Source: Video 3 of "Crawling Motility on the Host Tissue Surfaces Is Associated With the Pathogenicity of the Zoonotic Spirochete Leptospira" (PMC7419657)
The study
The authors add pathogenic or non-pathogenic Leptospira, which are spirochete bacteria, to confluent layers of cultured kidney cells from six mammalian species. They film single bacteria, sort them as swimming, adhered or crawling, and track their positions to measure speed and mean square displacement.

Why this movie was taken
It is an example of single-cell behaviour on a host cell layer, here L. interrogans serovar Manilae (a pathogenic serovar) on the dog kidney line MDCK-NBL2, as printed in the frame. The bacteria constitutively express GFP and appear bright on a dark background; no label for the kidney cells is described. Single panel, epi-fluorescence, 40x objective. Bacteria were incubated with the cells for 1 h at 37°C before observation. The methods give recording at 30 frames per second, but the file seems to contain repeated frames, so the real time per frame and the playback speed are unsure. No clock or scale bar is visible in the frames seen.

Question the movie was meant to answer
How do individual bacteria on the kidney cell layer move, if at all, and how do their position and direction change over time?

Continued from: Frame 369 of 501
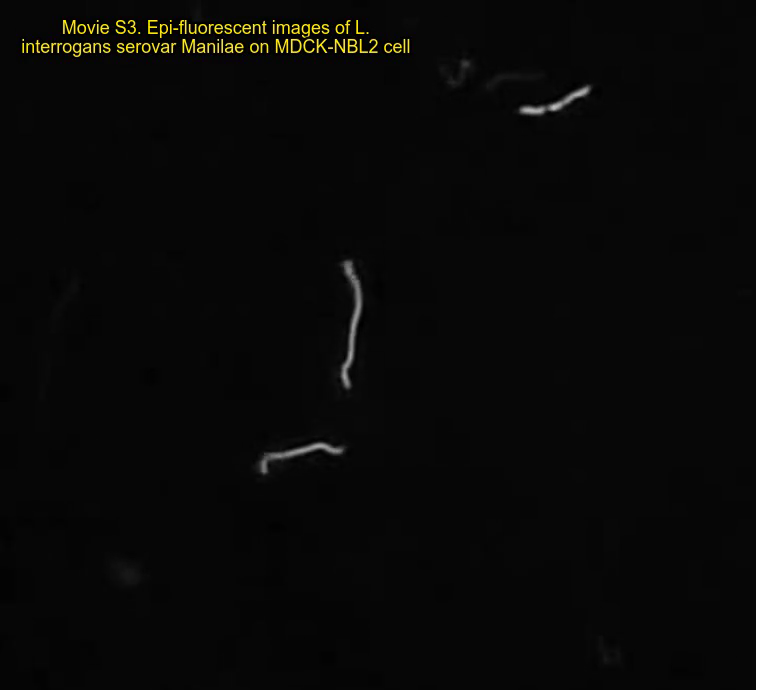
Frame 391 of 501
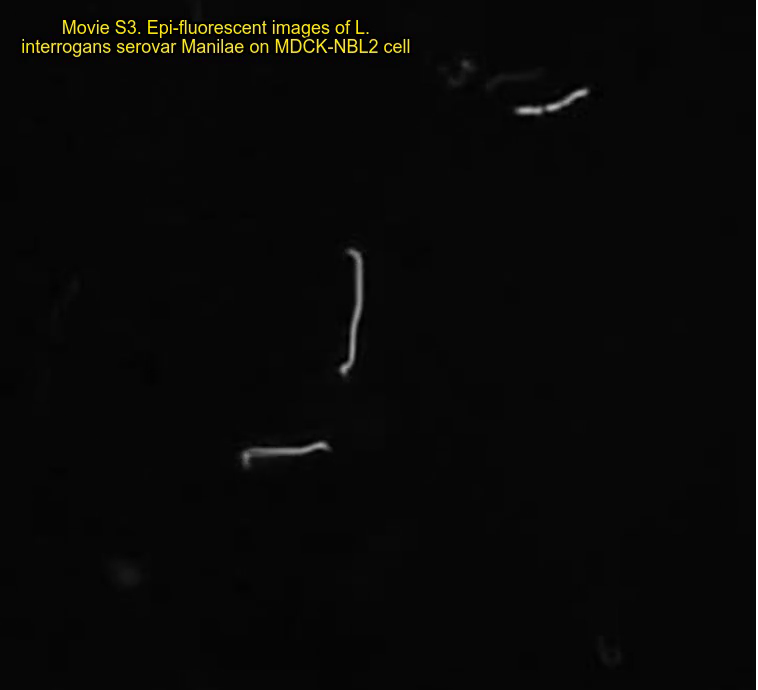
The wavy bacterium reverses once more and slides toward its hooked end by about 15% of its length, so its run the other way was brief. Nearly all of this comes early, as the hook opens into a frayed, thickened tip and the opposite arm shortens past the fixed crest. Once the hook re-forms, the body almost stalls while that end flips across the axis, looks doubled and flips back. This again pairs a frayed leading end with advance and a hooked one with stalling; the hooked end's motor still turns, but perhaps it now opposes the roll driven from the other end, or the contacts resist it.

The central bacterium shifts from pivoting to crawling, moving about a tenth of a body length away from its neighbour, mostly later in the interval. Its near tip draws in around a nearly fixed bend, so it too appears to slide through contacts. Its leading tip alternates between frayed and hooked forms throughout this advance and ends as a sharp hook, so that shape alone does not stop or reverse it.

The distant bacterium creeps toward the faint cells by only about 5% of its length, its kink moving with it.

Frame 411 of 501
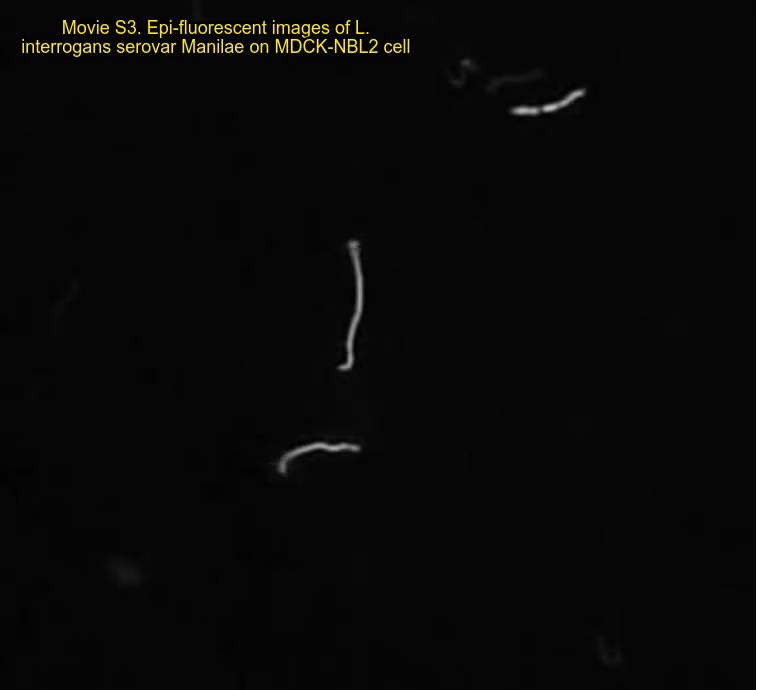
The wavy bacterium reverses again and makes one of its longer runs, sliding away from its hooked end by about 35% of its length. It stalls first while the hook flips across the body axis and fades to a stub. It then starts moving as this end looks frayed and doubled, and keeps a steady pace while the end settles into a trailing hook. The body threads past a crest that stays fixed, while the arm behind it swings sideways and curves broadly. This suggests a firm but slippery contact near the crest and weaker hold behind it. The leading arm becomes slightly wavy rather than clearly spiral, and the frayed end trails for most of the run, so the motor-switch pattern is only partly seen.

The central bacterium nearly stalls. Its far hook unfolds into a thickened, knobby tip, probably gyrating, while the near hook stays put. The hook noted last time therefore did not bring a reversal.

The distant bacterium creeps another 5% or so toward the faint cells, its kink still travelling with it, so its body seems to move as a unit.

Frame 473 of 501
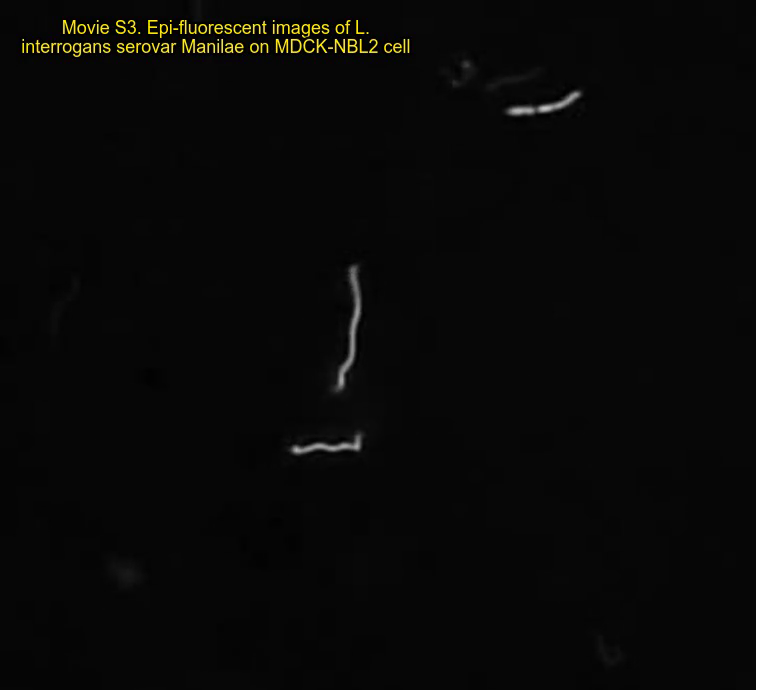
The central bacterium reverses again and crawls toward its wavy neighbour by about 15-20% of its length, one of its longer runs in that direction. It stays stalled at first, then backs up steadily. The sideways hook facing the neighbour unfolds into a kinked, slightly blurred leading tip, while the knobby far end becomes a small, changing bend. This fits motor switching, although neither end forms a clear spiral or a full hook.

The wavy bacterium keeps shuttling past fixed mid-body crests in four short slides, each about 10-20% of its length. It slips toward its hooked end, then away, then back, and finally away again. Its end mostly frays or thickens as it leads and is a sharp hook as it trails during the longest slide away, which again fits motor switching. Between slides the hook flips across the body axis and once looks doubled, as expected for a rolling end. The arm that had swung sideways comes back into line and swings out again, so its weaker hold probably lets it pivot. At the end the hook shrinks to a short stub as the opposite tip lengthens and bends sharply.

The distant bacterium creeps about 7% farther toward the faint cells, its kink still moving with it.

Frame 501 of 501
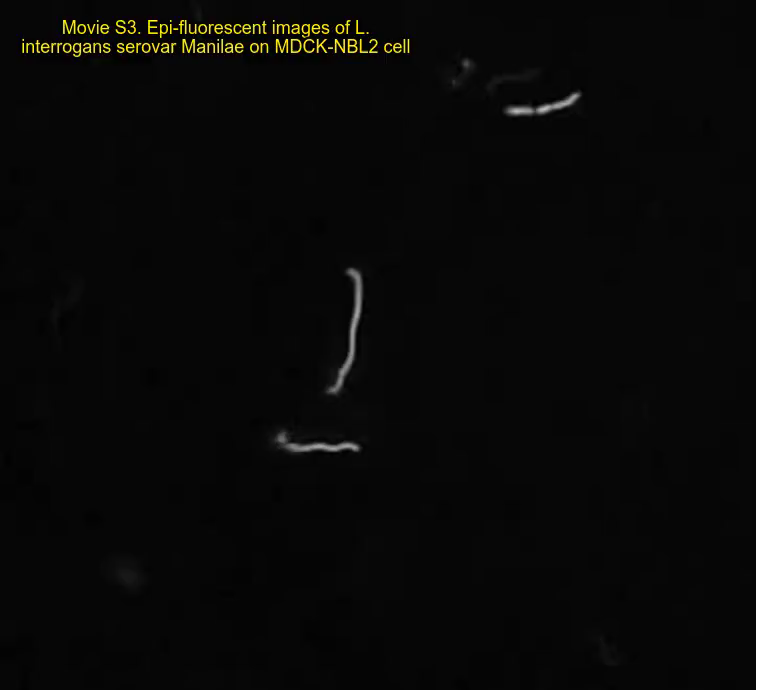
The wavy bacterium reverses and slides toward its formerly hooked end by about 10-15% of its length, so the end-shape change in the last note did precede a new run. The sharp bend at its opposite tip is drawn into line as the leading arm lengthens past the nearly fixed crests, favouring lengthwise sliding over out-of-plane rolling alone. Most of the advance comes early; the body then nearly stalls while the leading end looks doubled and frayed. A gyrating leading end therefore does not guarantee progress, probably because contacts resist the rolling body.

The central bacterium creeps about 5% of its length closer to its neighbour, stalls, then begins to slip back away by about the same amount, perhaps the start of another reversal. Its far tip, which leads this last move, is curled into a hook, so end shape again predicts direction poorly. The distant bacterium stays put, its kink unmoved.

The three focused bacteria thus combine adhesion with short, reversible crawls, so continued motor activity gives limited net displacement here.

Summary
*L. interrogans* is driven by one periplasmic flagellum at each end. From other work, these motors roll the body and reshape its ends, and adhesive components that shift in the outer membrane turn rolling into crawling, without direct thrust from the spiral end [PMC8837006]. In this movie, three focused bacteria stayed attached, or nearly so, to the unlabelled epithelium while their ends kept hooking, fraying and flipping, so adhesion did not stop the motors.

The central bacterium ran away from and back toward its neighbour in about eight reversals, starting near frame 32, and also pivoted about its mid-body (frames 215-369). The wavy bacterium slid lengthwise past one fixed crest from the first frames to the last, reversing about 17 times, with longer runs after frame 241. The distant bacterium slipped slightly and returned by frame 115, broke loose by frame 215, reversed by frames 297 and 349, and then crept ever more slowly until it stopped.

End shapes often swapped at reversals, as motor switching predicts, but not always. Times are frame numbers because real time is unsure.

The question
The movie answers this partly. It clearly shows that all three focused bacteria crawl in short, reversible runs, mostly along the body axis and without turning end for end, separated by stalls and pivots. Between frames 1 and 501, the central bacterium ends within about 5% of a body length of where it began and the wavy one within about 10-20%, despite longer excursions (frames 179 and 297). The distant bacterium ends about 0.9 body length away with its axis turned by roughly 45° (frames 179, 297 and 501). None clearly swims.

Absolute speeds and mean square displacement cannot be judged without a scale and reliable timing. Three bacteria cannot represent the population, and the unseen host surface leaves contact inferred.

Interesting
The wavy bacterium's crest stays within about 4% of a body length throughout (frames 1, 179, 297 and 369), while one arm lengthens almost exactly as the other shortens. The distant bacterium also threads past a fixed bend (frames 179 and 231). A local adhesive patch, surface relief or host-cell border may guide them. Confidence is high for the fixed crest, low for its cause. Labelling host membranes and junctions, or imaging adhesin-coated beads on the bacterium, could test this.

The distant bacterium carries a dim gap, about a third of the way along its body (frames 1, 369 and 501). It moves with the cell, passing through the fixed bend by frame 215, so it belongs to the bacterium. It could be a division septum, two cells joined end to end, or a twist out of focus. Confidence in which is low. A membrane or cell-wall stain and longer imaging would distinguish these.

Motors keep working during stalls, and a frayed, gyrating leading end does not guarantee progress (frame 501). In some runs advances paired with a frayed leading tip and pauses with a hooked one (frames 297 and 349), but in others the frayed end trailed (frame 411). Contact strength may therefore limit crawling as much as motor output does. Confidence is moderate. Adhesin mutants, altered viscosity and high-speed imaging of both ends could separate the two.

